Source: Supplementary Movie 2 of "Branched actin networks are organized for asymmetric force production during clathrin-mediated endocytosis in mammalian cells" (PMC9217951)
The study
The authors use genome-edited human induced pluripotent stem cells (WTC10 line) in which endocytic and actin proteins are fluorescently tagged at their own genes. They film clathrin-mediated endocytosis in living cells to study how branched actin is organised in space and time relative to endocytic sites.

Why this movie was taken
It is a representative recording of the triple-tagged line ("ADA" cells), with no drug treatment. AP2M1-tagRFP-T (magenta) marks the clathrin coat adaptor AP2; DNM2-tagGFP2 (green) marks dynamin2, which acts at the vesicle neck in scission; ARPC3-HaloTag with JF635 ligand (cyan) marks the Arp2/3 complex, a reporter of branched actin. One merged panel shows the basal plasma membrane by TIRF microscopy, which lights up only a thin layer next to the coverslip. The three channels were taken one after another, so a fast-moving spot may be slightly displaced between colours. One frame per second for 4 min; printed clock in min:s. Scale bar 5 µm.

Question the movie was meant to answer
Where and when do AP2, dynamin2 and ARPC3 signals appear at the basal membrane, and how do they relate to one another?

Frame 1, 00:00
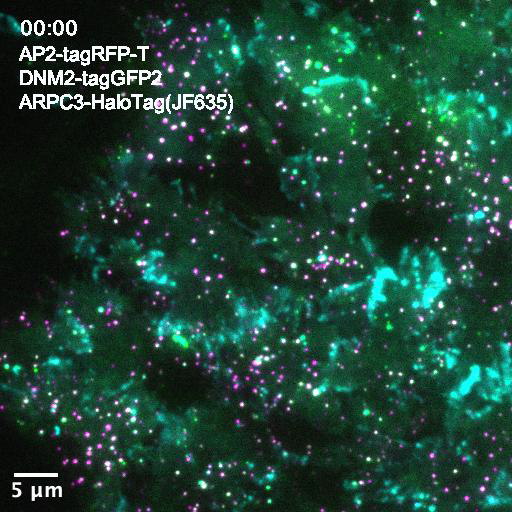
These human stem cells are taking up membrane and cargo through many clathrin-coated pits on their basal surface. From other work, AP2 binds PI(4,5)P2 and cargo and recruits clathrin as the coat grows. Dynamin2 then gathers at the narrowing neck and cuts it using GTP hydrolysis, while Arp2/3 nucleates branched actin that can help bend the membrane and drive the vesicle inward. Because the tags are on the endogenous genes, the movie can test whether ARPC3 joins each site late, alongside dynamin2, and whether it sits on the coat or beside it.

The pits are out of step with each other: some AP2 spots carry little dynamin2, probably young or stalled coats, while others overlap strongly with dynamin2, as expected nearer scission. In this merge AP2 plus dynamin2 already looks white, so a white spot does not prove ARPC3 is there. A few dynamin2 spots lack obvious AP2 and may belong to other membrane carriers or structures.

Most of the bright ARPC3 lies in micrometre-scale ribbons and patches with few coats, probably protrusions or cell-edge actin, so the endocytic pool must be picked out against them. Dark areas are probably gaps or membrane lifted off the coverslip. One frame cannot give the order of arrival.

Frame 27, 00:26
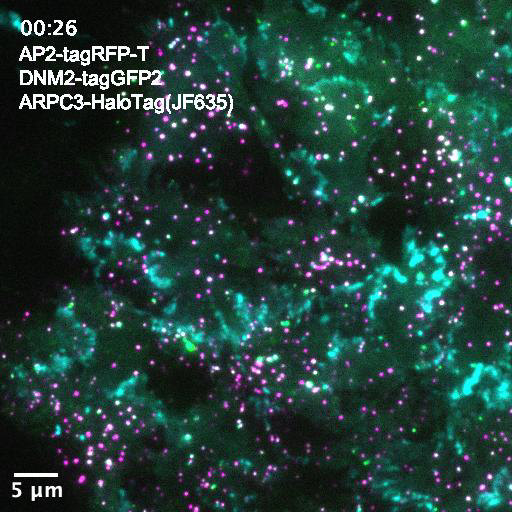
Most coats hold their position on the basal membrane while their molecular makeup changes, as expected for anchored pits maturing out of step. One AP2-rich site near the right edge shows a late stage following the coat: AP2 is steady, dynamin2 jumps at about 00:12–00:15, and from about 00:18–00:21 ARPC3 builds on one flank, roughly half a micrometre from the coat centre, while the opposite flank stays flat. Dynamin2 and branched actin are joining a preformed coat, and this actin lies beside it, although ARPC3 directly on so bright a coat could be hidden in the merge. A second AP2 site, on the far side of the right-hand dark gap, gains dynamin2 by about 00:20 with at most faint ARPC3. On the gap's other side, a pair of coats already rich in dynamin2 slides about 1 µm, one with a faint ARPC3 excess.

The larger ARPC3 structures remodel faster than the coat pattern: the upper ribbon fades to a thin arc, and the bright fan below the right-hand gap breaks into rounded patches, probably through branched-network disassembly and new nucleation. Diffuse dynamin2 signal also dims, probably partly from bleaching, so spots that now look AP2-only have not necessarily lost dynamin2.

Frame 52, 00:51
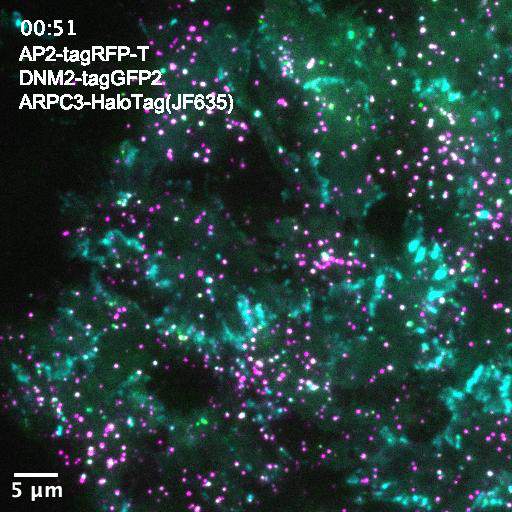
At least one pit appears to have finished: of the dynamin2-rich pair sliding along the right-hand dark gap, one site loses AP2 and dynamin2 together between about 00:33 and 00:45, while its neighbour keeps AP2 and loses only part of its dynamin2. Losing coat and late markers together fits scission and inward departure from the TIRF layer, although disassembly in place would look similar.

The site near the right edge ends its burst differently. ARPC3 on its flank stays high until about 00:40 and then falls, dynamin2 falls by about two thirds, and by 00:51 a dimmer AP2 coat remains. Part of the coat may have budded, or the attempt may have failed. The chain of AP2 sites left of the ARPC3 fan also stays put while late markers flicker on one part, so recruitment is local, probably because these are several adjoining pits or a long-lived clathrin plaque with budding edges.

Branched actin outside the coats keeps turning over. The ARPC3 patch below and left of the fan fades within about 25 s, while ARPC3 builds around a dark area at lower right, probably a moving membrane edge. The bright dynamin2 streak left of centre shrinks to a small spot; with little AP2, it was probably not an ordinary pit.

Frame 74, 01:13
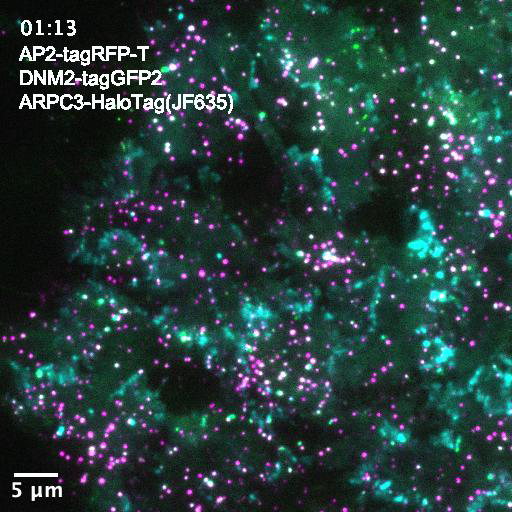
Late-stage proteins can leave a pit before its coat does. Two sites below and left of the fragmented ARPC3 fan show this: each overlaps strongly with dynamin2 at first, one turns AP2-dominated by about 01:07 and the other by about 01:10–01:13, and both AP2 spots stay in place. No ARPC3 excess appears at either. Dynamin2 may have been recruited without completing scission, or one vesicle may have budded from a larger coat that remained; coats that outlive a scission event are known from other cells (PMC3062526). Both look different from the complete signal loss seen earlier.

The neighbouring AP2 chain strengthens its focus of late markers at the same place, with a clear ARPC3 excess by 01:13, so late recruitment is sustained or repeated there, as expected of a plaque or hotspot.

The non-endocytic branched actin reorganises on the same timescale. ARPC3 patches beside the right-hand dark gap merge and extend along its edge, while the fan below breaks into rounded foci. At lower right the ARPC3-bordered dark area partly fills in, probably as a protruding membrane edge closes it or the membrane re-contacts the coverslip.

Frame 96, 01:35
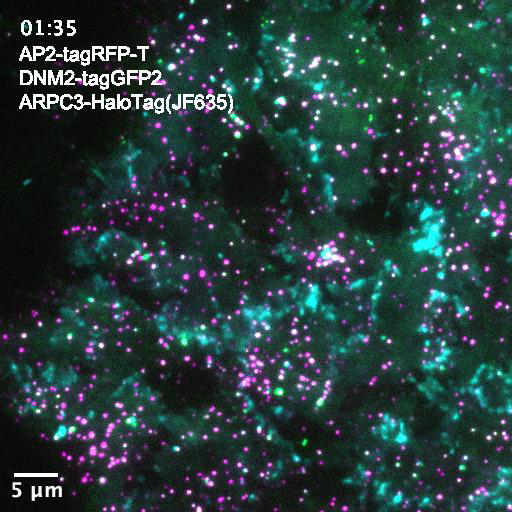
Dynamin2 recruitment comes and goes along a short row of coats. In the curved chain of AP2 sites at the right rim of the dense AP2 ring, below and left of the fragmented ARPC3 fan, most sites are AP2-dominated at 01:13. Several gain dynamin2 around 01:24–01:28, and by 01:35 most upper ones are AP2-dominated again, leaving a larger, dynamin2-rich focus at the lower end. AP2 persists throughout, so these are probably linked or neighbouring coats that bud or attempt scission without dismantling the whole array.

Inside the ring, one modest coat gives a clearer sequence: AP2 is steady, dynamin2 roughly doubles between about 01:23 and 01:32, and an ARPC3 focus appears at about 01:32 and is strong by 01:35. Branched actin here arrives within seconds of dynamin2, on a coat already made.

The larger AP2 cluster near the central dark gap keeps its late-marker focus, with ARPC3 at its strongest so far. Branched actin also grows without obvious coats: a diffuse patch below this cluster condenses into a bright focus, probably through local nucleation. Meanwhile, ARPC3 foci below the fan lose intensity, and the patch at the far right thins to a ring-like border, probably a remodelling membrane edge or actin ruffle.

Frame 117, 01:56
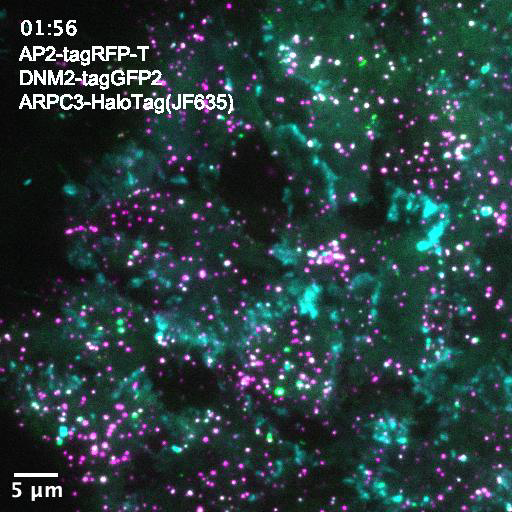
A pit inside the AP2 ring appears to finish: as its ARPC3 focus strengthens, AP2 falls from about 01:47 and is gone by 01:56, dynamin2 drops with it, and ARPC3 is left almost alone. Branched actin outlasting coat and dynamin2 fits a vesicle leaving with actin at or behind it, though coat disassembly would look similar. The lower end of the curved AP2 chain also loses dynamin2 and most AP2 together between about 01:42 and 01:54, so that coat may have budded.

Late recruitment subsides at the AP2 cluster near the central dark gap, while its coats stay. Its compact ARPC3 focus weakens from about 01:42, leaving AP2-rich spots, a few still with dynamin2. Branched actin here looks like a local burst lasting tens of seconds.

The large ARPC3 fan grows sideways along the neighbouring dark gap, adding finger-like extensions from about 01:42, probably as Arp2/3 drives a new membrane protrusion. Below it, an ARPC3 arc fades around AP2 sites that largely persist, so these larger networks turn over independently of the coats. One bright dynamin2 spot in the dense ring stays fixed on a steady AP2 coat through the interval, far longer than the brief recruitment expected at scission.

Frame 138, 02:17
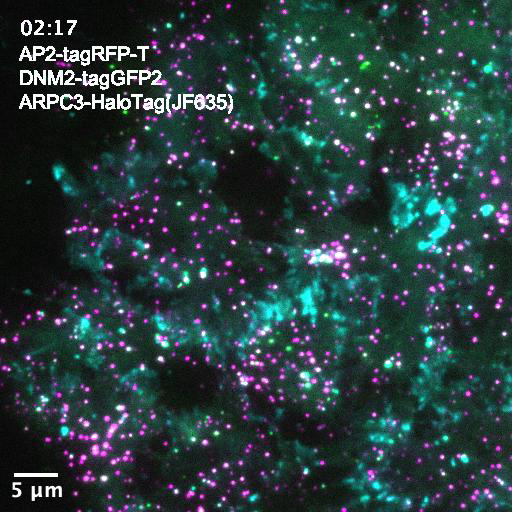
The AP2 cluster near the central dark gap starts a second round of late recruitment, but at different coats. The first ARPC3 focus had weakened by 01:56; a new one builds from about 02:02 on the side facing the gap, roughly 1.7 µm away, and is strong by 02:12–02:17 while dynamin2 rises across the cluster. This favours a hotspot or plaque whose parts fire in turn, rather than one pit repeating; whether each burst releases a vesicle is unclear.

In the dense AP2 ring, the long-lived dynamin2 spot fades from about 01:58 to 02:10 and leaves its AP2 coat behind, so this coat held dynamin2 without departing. The ARPC3 focus left by the vanished coat dims gradually. A neighbouring ring coat keeps its AP2 while dynamin2 peaks near 02:07, and ARPC3 brightens beside it. The curved chain at the ring's rim has largely dispersed.

The fan's finger-like ARPC3 extensions fill in and round up into a perforated patch, probably as new branched networks join under a spreading membrane. ARPC3 also spreads along the upper border of the AP2 ring and into a finger at the left free edge, while the ribbon beside the central gap fades.

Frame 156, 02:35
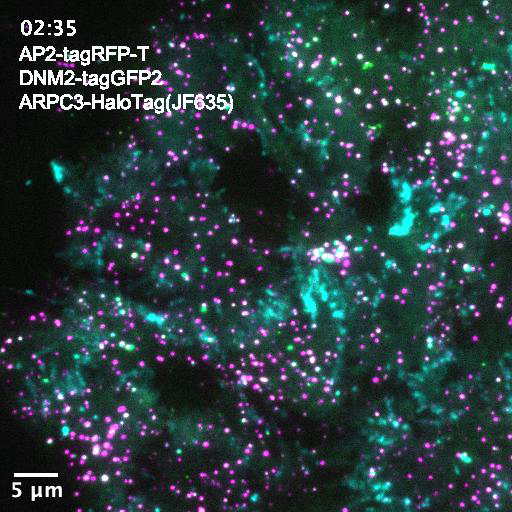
Two pits run through a late sequence that ends with branched actin. At the right end of the AP2 cluster near the central dark gap, a coat already rich in dynamin2 at 02:17 gains ARPC3 from about 02:20; ARPC3 is highest near 02:35 as AP2 and dynamin2 fall. Right of the AP2 ring, a bright AP2 and dynamin2 spot gains ARPC3 on one side, loses AP2 by about 02:24–02:30, and leaves a spot of ARPC3 with dynamin2 that shrinks and is nearly gone by 02:35. Actin beside the coat and outlasting it fits actin-assisted departure, though an aborted site could look similar.

In the cluster itself the second ARPC3 burst ends by about 02:23, while dynamin2 stays high and the coats remain, which supports a hotspot more than a single pit leaving.

In the fan, ARPC3 concentrates beside the dark gap: from about 02:23 this side thickens and extends downward into a dense band, while the opposite lobe thins and fragments. Arp2/3 nucleation has probably shifted toward that membrane edge. Below the cluster, ARPC3 branches sideways and forms a beaded line beside the AP2 ring, possibly a cell border.

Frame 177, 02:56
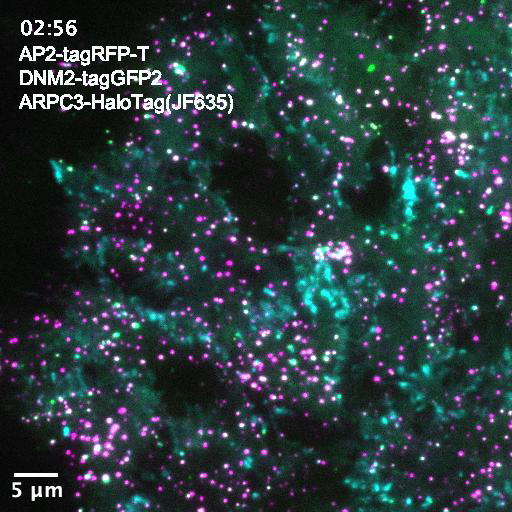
The ARPC3 fan beside the right-hand dark gap is being dismantled from its lower end. The dense foot that had just grown downward holds until about 02:42, breaks up from 02:46, and by 02:56 is a row of small foci, while the upper part persists and a thin ARPC3 strand runs upward along the gap. Branched actin is probably losing nucleation below faster than above. The gap meanwhile widens away from the fan, and a new thin ARPC3 line with a few coats borders that opposite side from about 02:46, so Arp2/3 probably assembles along whichever membrane edge is moving.

The AP2 cluster near the central gap begins to shrink. ARPC3 from the network beneath it, loosening from dense streaks into a perforated mesh, pushes up into the cluster's left half, and AP2 there falls by roughly a fifth between 02:35 and 02:56, while the right half keeps its coats and much of its dynamin2. The spreading network may displace or help internalise these coats, or the membrane may be shifting. At the cluster's right end, the coat that gained ARPC3 has now vanished.

Two dynamin2-rich structures with little AP2, above the right-hand gap, persist throughout, longer than expected for a scission burst, so they are probably not ordinary pits.

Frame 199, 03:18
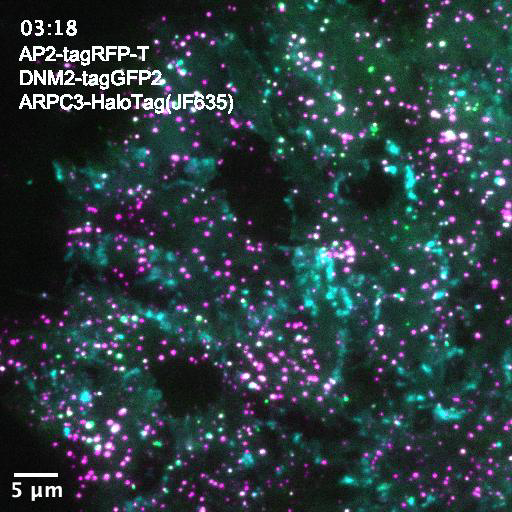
The AP2 cluster near the central dark gap keeps losing coats on its left side as the ARPC3 mesh advances over it: by 03:18 ARPC3 covers about half of the cluster's left half and AP2 there has dropped further, while the right half remains AP2-rich with slightly less dynamin2 than at its 02:40 high. So much branched actin lies where coats are disappearing, rather than in brief spots, that it is probably a larger network moving in, and it need not be serving scission.

To the right of the mesh, an ordinary-looking coat gives a clear sequence. Its AP2 is steady, dynamin2 rises from about 03:00 to a peak near 03:08, and ARPC3 builds from about 03:08, displaced to one side, and is highest near 03:17 as AP2 and dynamin2 fall. Dynamin2 is seen first here, but ARPC3 on the bright coat could have been partly masked, so the lead is uncertain by several seconds.

The ARPC3 fan keeps shrinking, thinning to a narrow strip by 03:18, while a separate focus brightens above it along the same gap. Nucleation has probably shifted along the membrane edge. New ARPC3 also forms a line further right and an arc at lower right, probably ruffles or cell borders.

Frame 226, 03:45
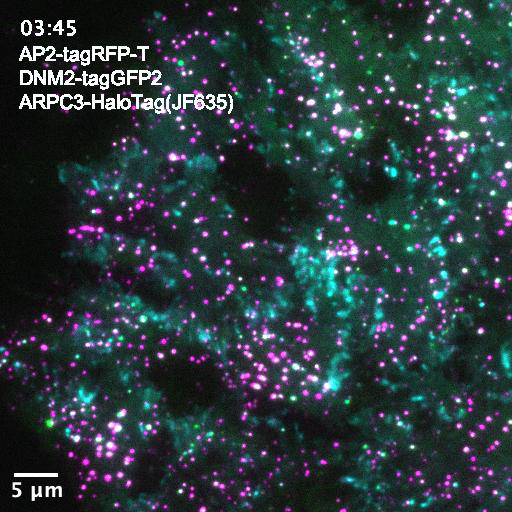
The AP2 cluster beside the central dark gap recruits dynamin2 again while it continues to contract. A row with strong dynamin2 forms along its lower right edge by about 03:32 and is largely AP2-dominated again by 03:45, yet the cluster's bright AP2 area has fallen to little more than half its 02:15–02:30 size, mostly by loss from the side now covered by ARPC3 mesh. Repeated dynamin2 recruitment fits a plaque or hotspot, but one that is being eroded or displaced. The mesh alongside stays bright as dynamin2 rises and falls, so actin coupled to this burst cannot be separated from that background.

The right-hand ARPC3 fan is almost gone: its strip thins from about 03:32 to faint foci, while the focus above it partly remains. The mesh's lower hook also breaks up, probably as nucleation falls behind disassembly. Meanwhile, ARPC3 builds at the lower end of the beaded line, against AP2 sites at the ring's edge. This could be endocytic actin or a cell-border burst.

Of the two long-lived dynamin2-rich structures above the right-hand gap, the one nearer the gap fades by about 03:32 as another dynamin2 focus brightens beside a nearby AP2 pair, and the other dims by 03:45. Neither was permanent; the new focus could be late recruitment or a relocated structure.

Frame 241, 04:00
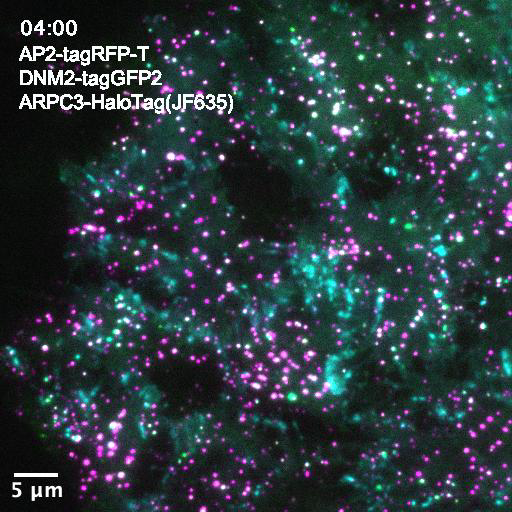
A separate short row of coats, between the ARPC3 mesh and the ARPC3 line further right and below the right-hand gap, recruits dynamin2 together. These AP2-rich sites gain dynamin2 from about 03:48, overlap strongly by 03:52–03:55, and still do so at 04:00, with no ARPC3 that can be separated from the bright overlap. They lie about 14 µm from the chain that did this near 01:25, so this is a new row. Neighbouring coats maturing almost together suggests a shared trigger, perhaps local membrane tension, but chance is possible.

ARPC3 at the lower end of the beaded line thickens into a hook alongside, not on, the AP2 sites at the ring's edge, which persist. Its size and scarcity of coats favour a cell-border or protrusive network over single-pit actin. On the ring's lower edge, one dynamin2-rich coat gains ARPC3 from about 03:47 and its AP2 falls at the end; whether it leaves lies beyond the movie.

The shrunken AP2 cluster near the central gap and the ARPC3 mesh beside it change little now. Overall, the movie supports dynamin2 joining preformed coats, with ARPC3 appearing beside a subset within seconds of dynamin2.

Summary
These stem cells take up cargo through many clathrin-coated pits on the basal membrane, each maturing on its own schedule. AP2 sites that appeared and vanished within the movie and lasted at least 16 s had a median life of 44 s. From other work dynamin2 cuts the neck while Arp2/3-nucleated branched actin helps bend the membrane. Several followed coats gained dynamin2 and then visible ARPC3 on one side (00:12–00:21, 01:23–01:35, 02:17–02:35, 03:00–03:17), and some were then lost, with ARPC3 lasting longest. Elsewhere dynamin2 left while AP2 stayed (01:07–01:13), so recruitment did not always end in coat departure. The AP2 cluster near the central gap had ARPC3 bursts at two spots 1.7 µm apart (about 01:13–01:50 and 02:02–02:20) and dynamin2 pulses until 03:32, then lost almost half its bright AP2 area from 02:15 to 04:00 as an ARPC3 mesh spread over its left half. Most bright ARPC3 formed larger networks with few coats, probably protrusions or cell borders. The right-hand fan fragmented, spread along the gap from 01:42, and was nearly gone by 03:45.

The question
The movie answers this largely. AP2 comes first and dynamin2 joins late. Because the merge can be separated wherever it is not saturated, I averaged 483 dim AP2 sites that gained dynamin2. AP2 reaches half its rise about 19 s before the dynamin2 peak, ARPC3 about 9 s before (7–11 s), and dynamin2 about 6 s before. ARPC3 and dynamin2 peak within about 3 s of each other; dynamin2 falls to half by 5 s, ARPC3 by 8 s and AP2 by 10 s. Nearby control spots show no such rise. Clear ARPC3 bursts occur at about 10% of these sites, a low estimate given the strict threshold and the exclusion of bright coats. There, ARPC3 is centred about 0.18 µm from the coat, against 0.06 µm for dynamin2 and 0.08 µm for simulated centred ARPC3, in no preferred direction. So branched actin usually sits to one side of these coats; super-resolution in this cell type gives about 0.11 µm (PMC12956820). Which of dynamin2 and ARPC3 comes first remains unresolved: the average puts ARPC3 slightly earlier, while bright single sites show dynamin2 first, where saturation can hide early ARPC3.

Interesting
1. The AP2 cluster near the central gap recruits late proteins at different spots in turn, then shrinks under an advancing ARPC3 mesh. It may be a plaque releasing vesicles from its edges, or coats pushed aside by a protrusive network. I am fairly sure of the recurrence and shrinkage, unsure of release or cause. A pH-pulse scission assay with transferrin receptor-pHluorin, and acute Arp2/3 inhibition, would test this.

2. Neighbouring coats in two separate rows, about 14 µm apart, gain dynamin2 almost together (01:24–01:28, 03:48–03:55). Shared membrane tension or lipid signalling could be the trigger. Confidence is low, since chance could produce this. Spatial correlation of events against randomised timings, then osmotic or PI(4,5)P2 perturbation with a tension or lipid probe, would test it.

3. Some dynamin2 lasts far longer than a scission burst. Two structures above the right-hand gap have little AP2 and persist until about 03:30 and 03:40; they could be tubules, other carriers or aggregates. One coat in the AP2 ring instead held dynamin2 for over a minute (about 00:55–02:10) and kept its AP2 afterward, probably a stalled or repeatedly budding site. I am confident they persist, unsure of their identity. Co-imaging clathrin, caveolin and endophilin, with photobleaching recovery to measure dynamin2 exchange, would distinguish these.

